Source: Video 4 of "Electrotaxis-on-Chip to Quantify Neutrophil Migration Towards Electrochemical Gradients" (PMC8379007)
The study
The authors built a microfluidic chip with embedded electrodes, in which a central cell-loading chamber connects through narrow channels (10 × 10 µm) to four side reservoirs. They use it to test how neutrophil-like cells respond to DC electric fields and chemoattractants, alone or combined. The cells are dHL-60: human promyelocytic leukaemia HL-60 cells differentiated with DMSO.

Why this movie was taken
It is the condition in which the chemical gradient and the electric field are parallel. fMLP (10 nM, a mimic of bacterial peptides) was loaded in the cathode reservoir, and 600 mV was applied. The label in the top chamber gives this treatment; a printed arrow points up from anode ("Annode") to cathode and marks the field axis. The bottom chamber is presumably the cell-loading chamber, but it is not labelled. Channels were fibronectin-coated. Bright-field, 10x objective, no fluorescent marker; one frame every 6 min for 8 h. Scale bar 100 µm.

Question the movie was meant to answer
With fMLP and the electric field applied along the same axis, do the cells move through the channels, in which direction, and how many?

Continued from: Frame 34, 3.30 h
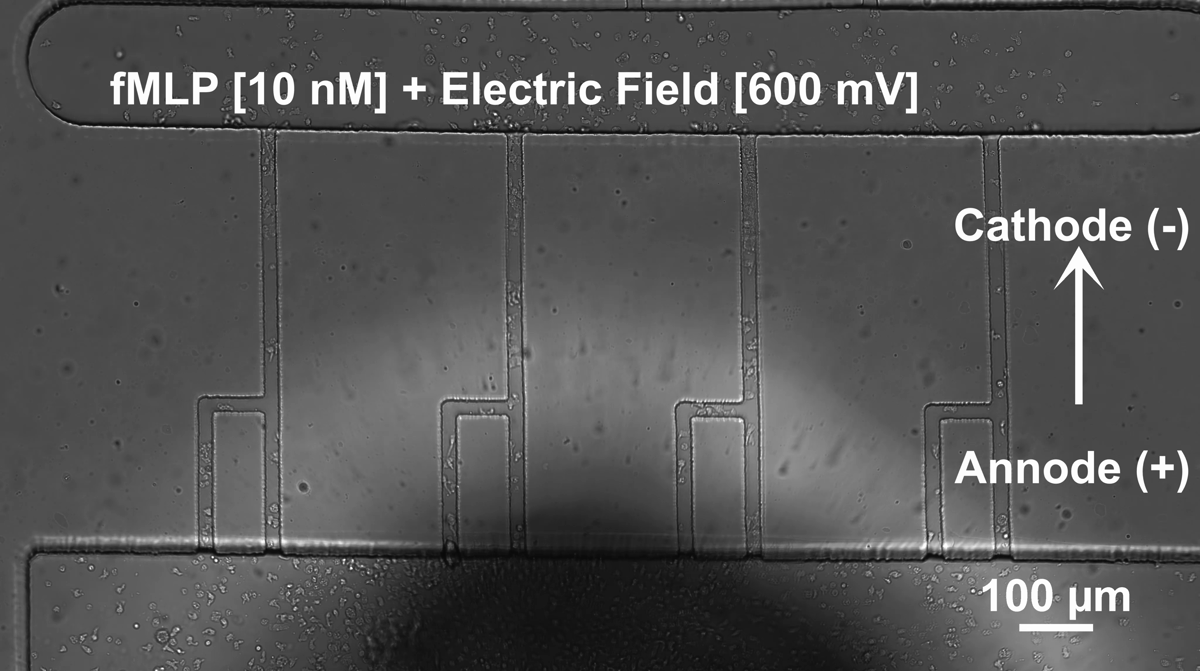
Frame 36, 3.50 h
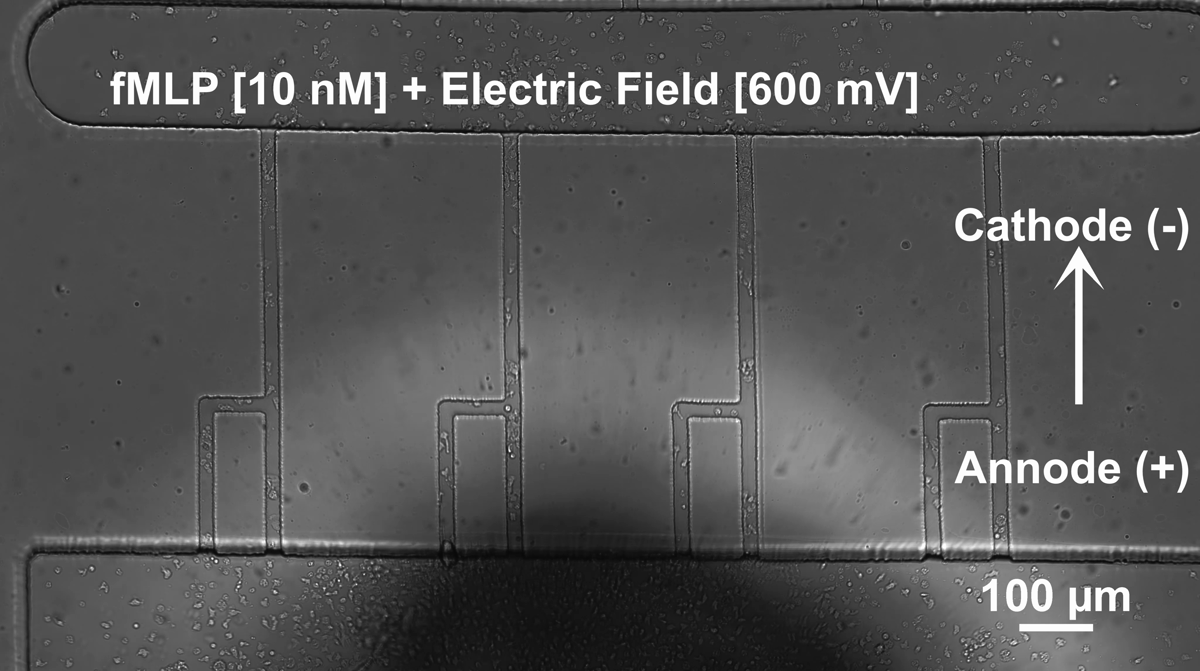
The dHL-60s keep delivering waves toward the cathode and fMLP source. In the fourth channel, the cells in the cross-arm at 3.40 h have left it by 3.50 h, apparently through the junction, while a file low in the detour climbs about 50–60 µm behind them (8–10 µm/min if identities hold). The large round cell and bright body in the straight entrance stay put, so the detour carries most of this traffic.

In the third channel, the cross-arm remains crowded at 3.40 h but holds only a few rounded cells by 3.50 h. A compact cluster now sits about 50 µm above the junction. It may be the arriving group, or cells already there at 3.40 h that have stalled; six-minute sampling cannot decide. Elongated cells farther up suggest any slowing is local.

Both ends of the route have filled. The visible margins of the lower chamber hold about half as many cells again as they did before 2.6 h, so fresh cells have come up to the mouths from beyond the view, and the unlabelled part of the reservoir holds about 90 cells, roughly double its first two hours. Neither cue's contribution can be isolated.

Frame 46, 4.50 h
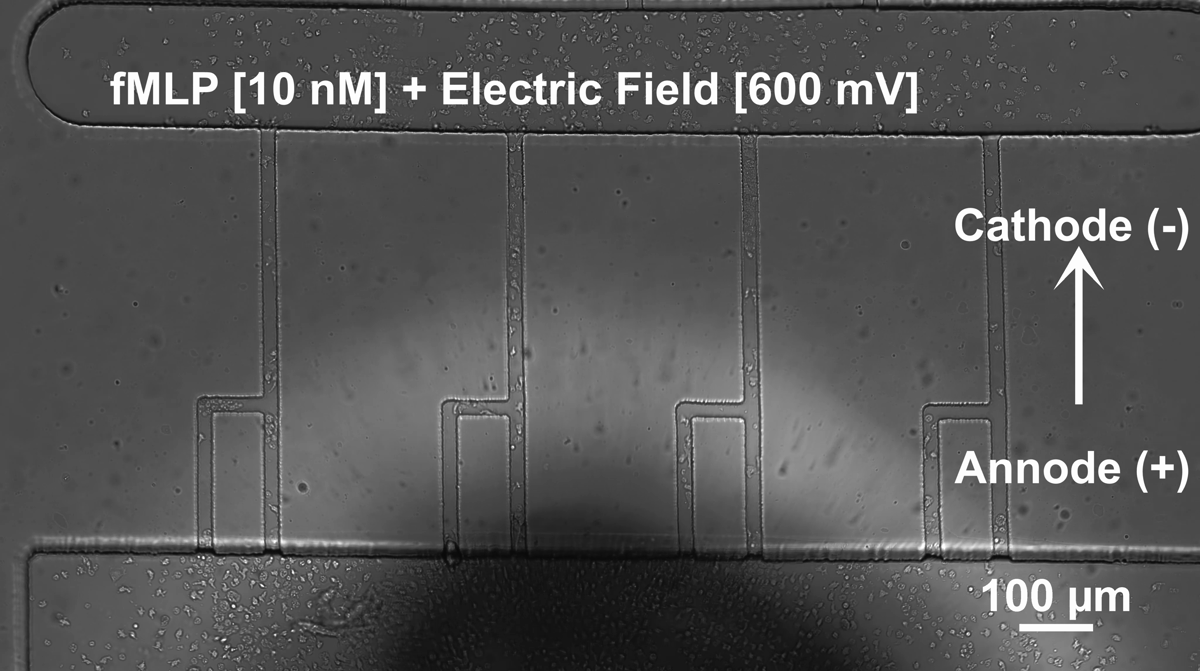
The dHL-60s still crawl toward the cathode and fMLP source, but the routes now differ in pace. In the leftmost detour, the rounded cluster that has crept up the side branch since 2.1 h, at only 1–2 µm/min, reaches the bend by 3.9 h and packs into the cross-arm by 4.1–4.2 h, where it lingers through 4.50 h. Faster cells cleared this corner within a frame or two, so these cells are probably weakly motile or stuck to one another. In the straight entrance, rounded cells also climb toward the junction at only about 1–2 µm/min if identities hold, while elongated cells continue in the shared channel.

The compact third-channel cluster has gone by 4.50 h, so any stall was temporary. Next to the reservoir the second and third channels stay packed, while the third and fourth are sparse lower down. The cathode reservoir keeps filling, from about 90 to 135 cells in its unlabelled part.

In the loading chamber, a rope-like strand with a clump attached lies between the first two channels and shifts and bends from frame to frame. It is probably floating debris or clumped material; its folding does not look like cells gathering.

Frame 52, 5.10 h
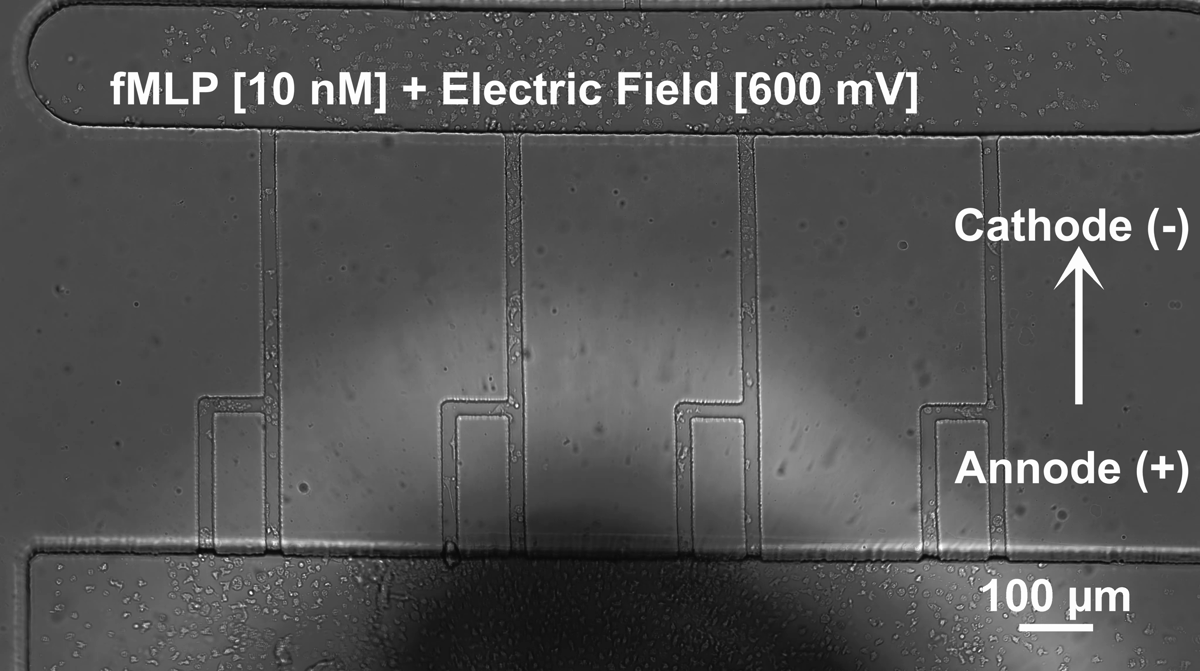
The dHL-60s keep sending small waves toward the cathode and fMLP source, so guidance and motility persist after five hours. In the third channel, one wave passes the junction around 4.60 h and leaves the detour almost empty by 4.70 h. Another is at the junction by 5.00 h, covering the cross-arm at about 12 µm/min if identities hold, with more cells climbing behind.

The fourth detour also empties and refills. Strikingly stretched cells in its side branch at 4.90 h are followed by elongated cells in the cross-arm at 5.00 h, which then advance more slowly toward the junction. Such stretching probably means the actin-driven front outpaces rear release. A round body at the bend and the large round cell in the straight entrance stay put as others pass.

The unlabelled part of the reservoir gains about 15–20 more cells over this interval. In the loading chamber the rope-like strand folds, swings round and splits from its clump by 5.10 h, moving far more than the cells beside it, so it is probably adrift.

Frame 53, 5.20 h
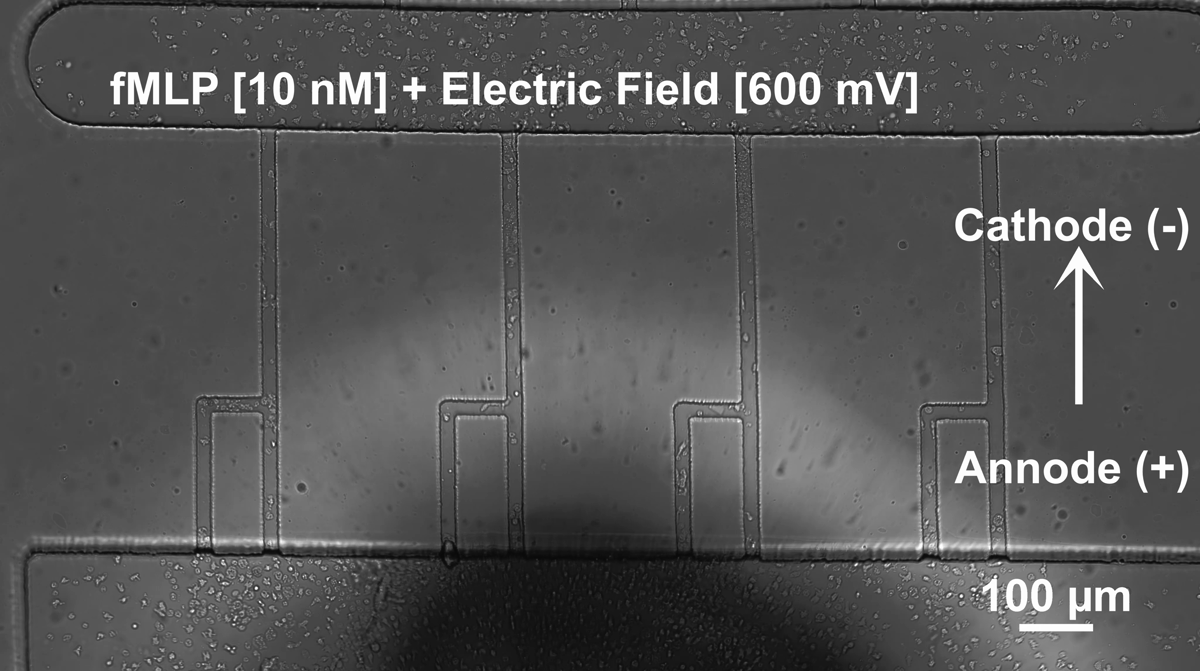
The dHL-60s keep migrating cathodeward and up-gradient, but the leftmost detour still acts as a holding point. Its cross-arm stays packed with the rounded cells that crept up the side branch, and others sit at the junction, while the file just above has moved on, apparently by 50–100 µm (8–16 µm/min if identities hold), leaving clear channel ahead. A blockage farther up is therefore unlikely. The held cells probably lack a stable front or adhere to one another, although cells at the junction may still obstruct those behind. A newer rounded cluster at the mouth of that side branch also stays, and a cell above it makes no headway.

Cells low in the neighbouring straight entrance climb about 35 µm (near 6 µm/min), faster than the 1–2 µm/min seen there earlier, so that slowing was not fixed.

In the second detour, two stretched cells leave the side branch and one elongated cell now lies in the cross-arm. If it was the leading one of the pair, it covered roughly 100 µm, about 17 µm/min, consistent with vigorous polarised crawling; the other is not accounted for. A bright round body at the bend was already there.

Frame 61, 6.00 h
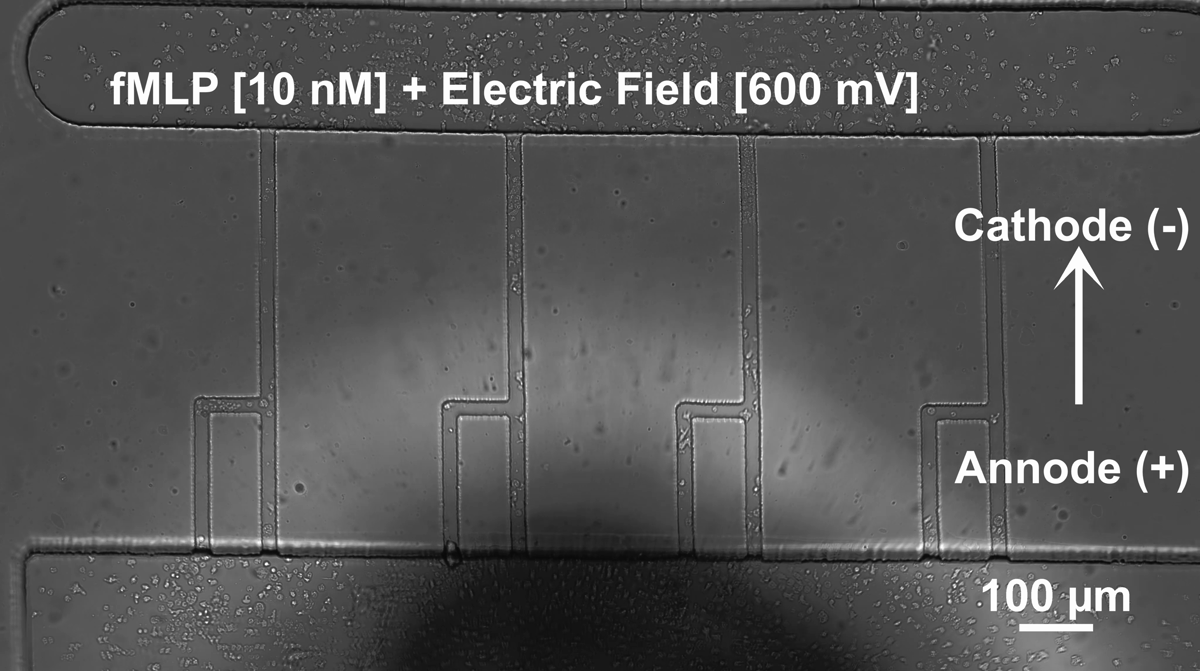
The dHL-60s still migrate toward the cathode and fMLP source, but traffic has become more uneven between channels. In the third channel, the earlier cells clear the junction and leave it almost empty by 5.50 h. New cells then climb the straight entrance at roughly 5–6 µm/min while others come round the detour. They gather at the junction at 5.90 h and apparently spread about 40–70 µm above it by 6.00 h, as elongated cells follow at the bend. Directed motility therefore survives at six hours.

The leftmost and fourth shared channels are now nearly empty although the lower chamber is no emptier than before, so fewer cells are entering there rather than fewer being available. The leftmost cross-arm remains packed despite open channel ahead, supporting poor polarity or mutual adhesion. In the fourth detour, a round body lingers at the bend while a few cells reach the junction. Near the reservoir, many cells in the second channel's packed stretch have become small and round, so many cells stop within about 200 µm of the source. The reservoir's unlabelled part now holds about 165 cells, four times its start, but gains come more slowly than between 3 and 5 h. The two cues remain inseparable.

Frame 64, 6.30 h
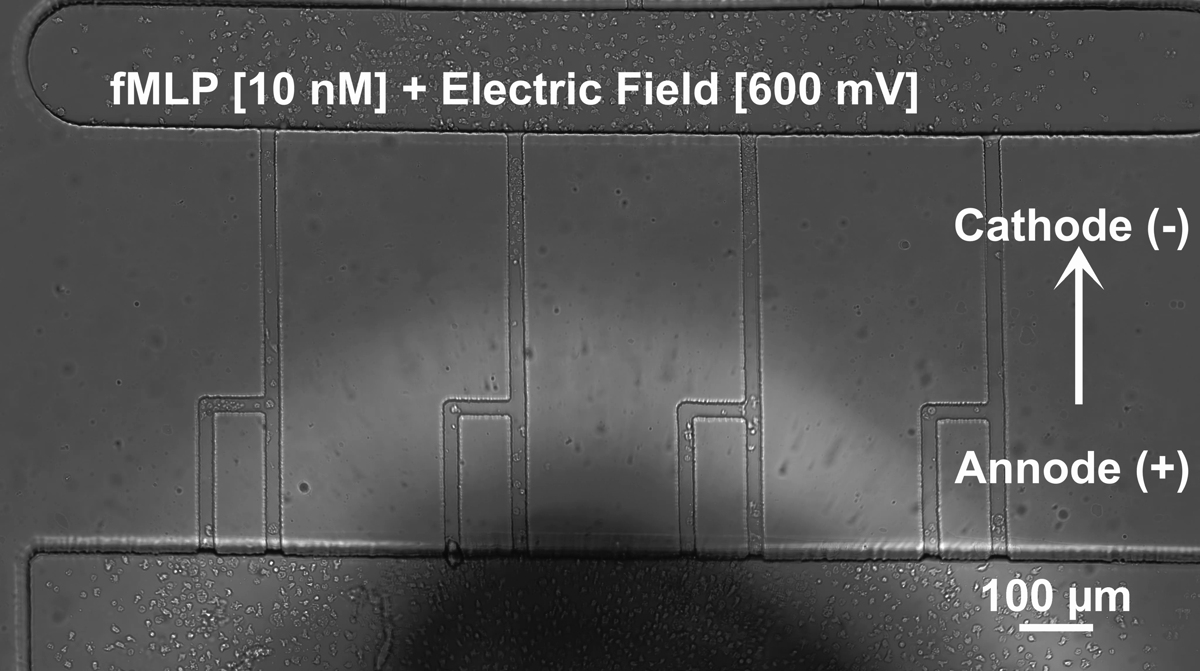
The dHL-60s still crawl cathodeward and up-gradient, but in smaller groups, and the leftmost channel has resumed delivery. Several cells now occupy its shared channel about 30–95 µm above the junction, a stretch nearly empty at 6.00 h. They may come from the straight entrance or have broken away from the packed cross-arm and junction, which otherwise stay occupied; local holding thus does not stop all traffic there.

In the fourth detour, elongated cells low in the side branch apparently climb about 80 µm by 6.10 h (near 13 µm/min) and reach the bend and cross-arm by 6.20 h, so strongly polarised crawlers remain. The large round cell and the one at the bend stay put, as does another round cell high in the shared channel, nearest the source. Poor motility beside active crawlers points to cell-intrinsic differences, although close to the source a flatter gradient or receptor desensitisation could also slow cells.

In the third channel, the earlier group thins upward while new cells gather at the junction. The rope-like strand still lies in the loading chamber at the edge of the shadow; it shows nothing about cell clustering.

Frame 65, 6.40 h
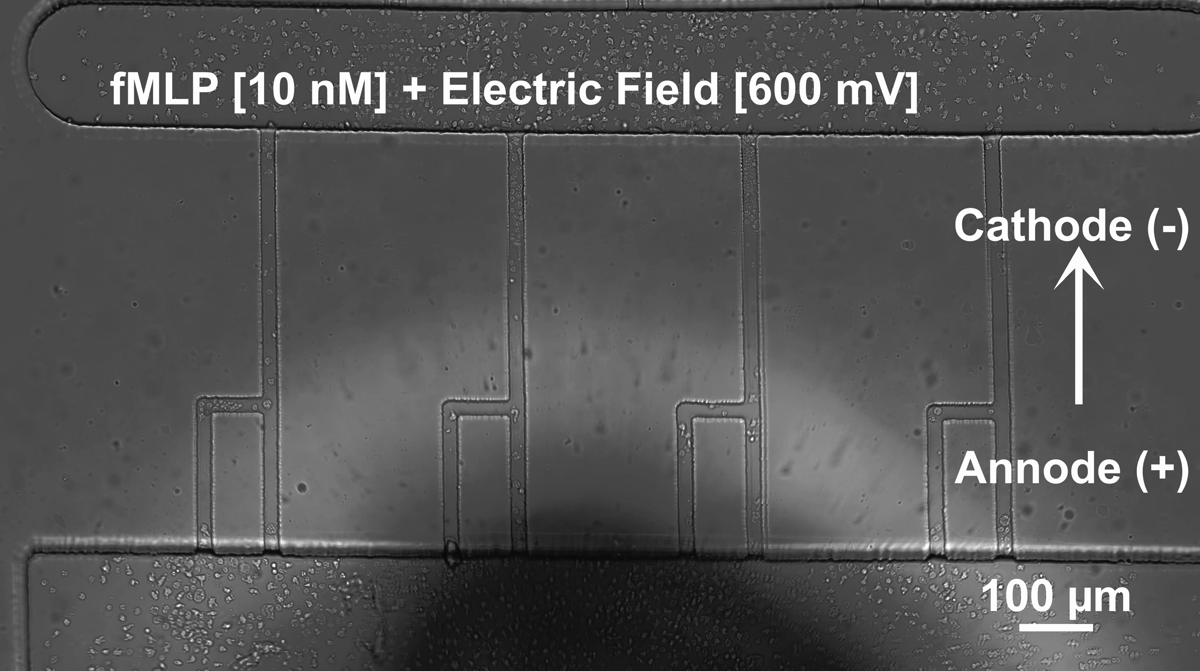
Directed crawling continues, but over these six minutes few dHL-60s make ground, and individuals differ sharply. In the second straight entrance, the leading elongated cell climbs about 20–25 µm into the junction, near 4 µm/min, while the three rounded cells or pairs behind it hold almost the same positions. With open channel ahead and neighbours in similar cues, they probably lack a stable actin front or are slow to release adhesion. The cells at that detour's bend also make no headway.

In the third channel, a cell now sits about 35–50 µm above the junction (6–8 µm/min if it came from the junction group), and one more occupies the cross-arm. Most cells at the bend and junction remain, so the group is thinning by single departures rather than as a wave. Receptor desensitisation, fatigue or fading cues could contribute, but one interval cannot show it. The lower chamber remains crowded around the mouths, so a shortage of cells does not explain the lull.

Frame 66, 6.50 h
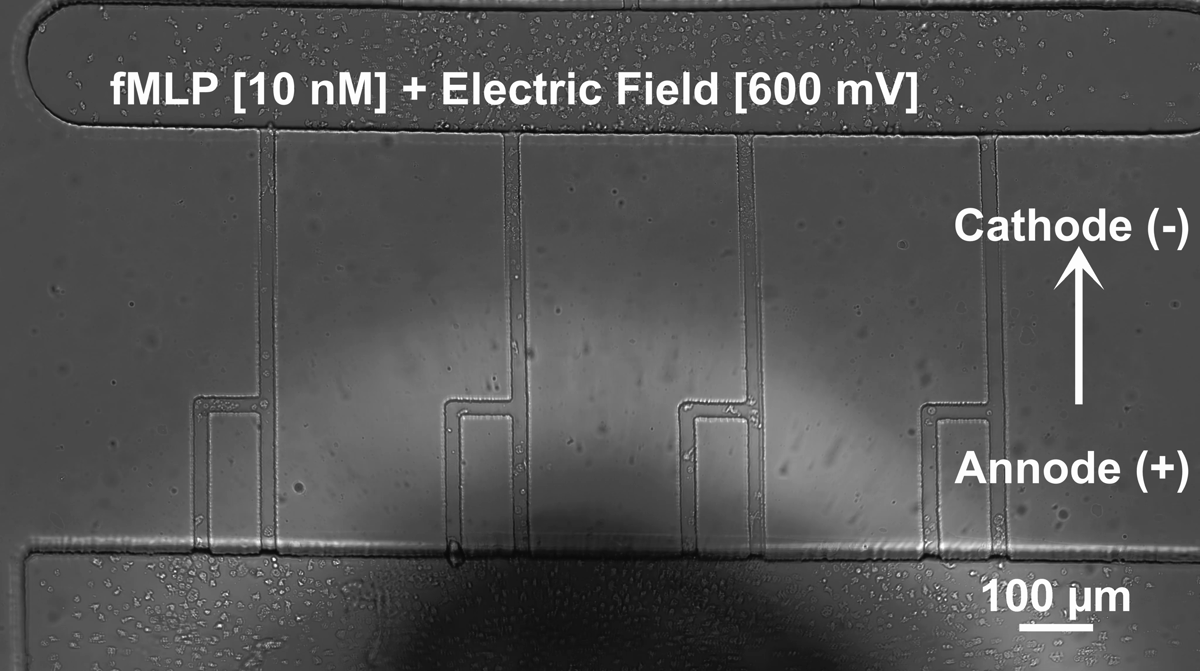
The dHL-60s regain pace, so the near-standstill of the previous six minutes was a pause rather than general fatigue or loss of the cues. In the second channel, the elongated cell at the junction has left, and a similar cell lies about 85–90 µm up the shared channel (near 15 µm/min if it is the same one). Two round bodies farther ahead hardly move, so this is crawling rather than flow.

Behind it, one of the paired cells climbs about 20 µm and spreads irregularly across the straight entrance, while its partner and the round cell below stay put. That cell has probably only now formed a productive actin front, so stalling was not fixed for all of them. At the detour's bend, a cell stretches around the inner corner into the cross-arm at about 2 µm/min.

In the third channel, bend cells enter the corner and cross-arm, and cells just below the junction edge into it. The body just above the junction has gone, probably upward, while stretched cells low in the straight entrance show that recruitment continues.

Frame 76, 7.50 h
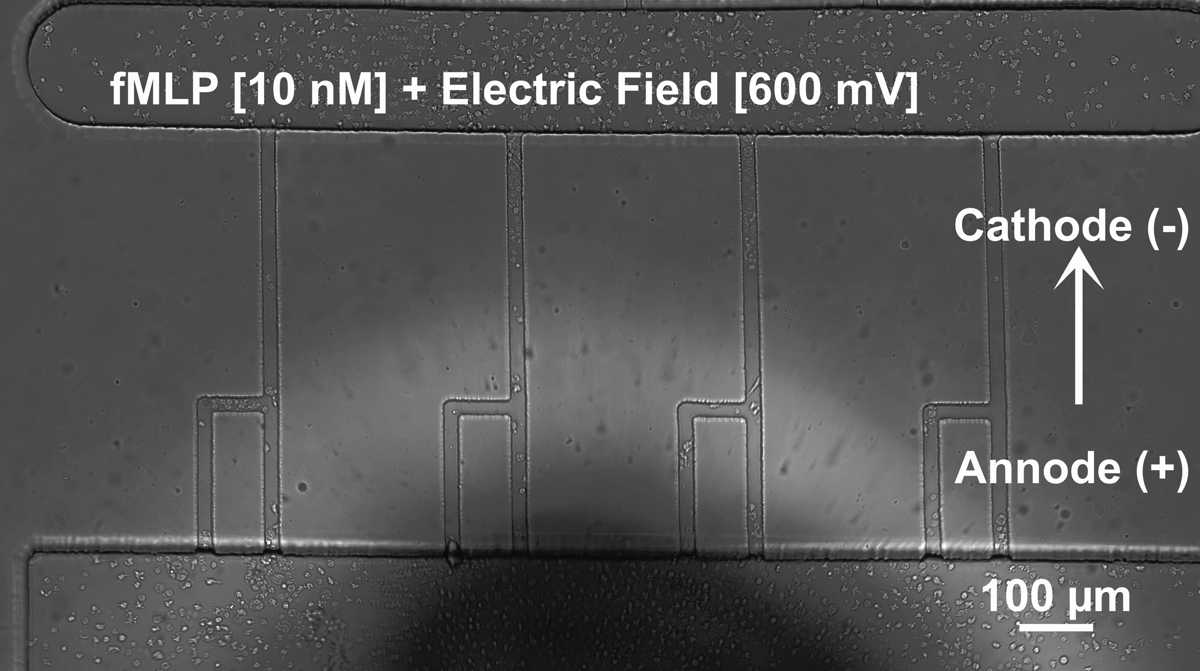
The dHL-60s still crawl toward the cathode and fMLP source, but the leftmost channel now carries single cells rather than waves. In its side branch, single cells leave the stretch just above the mouth and climb toward the bend at roughly 4–6 µm/min if identities hold, as others replace them. A stretched cell in the straight entrance at 6.70 h has apparently reached the junction by 6.80 h, near 14 µm/min, and two more are climbing by 7.50 h. Strongly polarised cells thus persist.

The cross-arm stays packed, and the round cell at its junction gains only about 10–20 µm in an hour. Two rounded bodies above advance about 100 µm at under 2 µm/min; weak crawling is likely, but slow electro-osmotic drift cannot be excluded for them.

In the third channel, the cross-arm has largely emptied while some bend cells remain. Its last 150–200 µm before the reservoir, like the second channel's, holds a standing pack of small round cells rather than a travelling file. The loading chamber is as crowded near the leftmost mouths as at 6.50 h, most densely at the straight one, so the thinner traffic reflects fewer cells entering or able to crawl, not a shrinking supply.

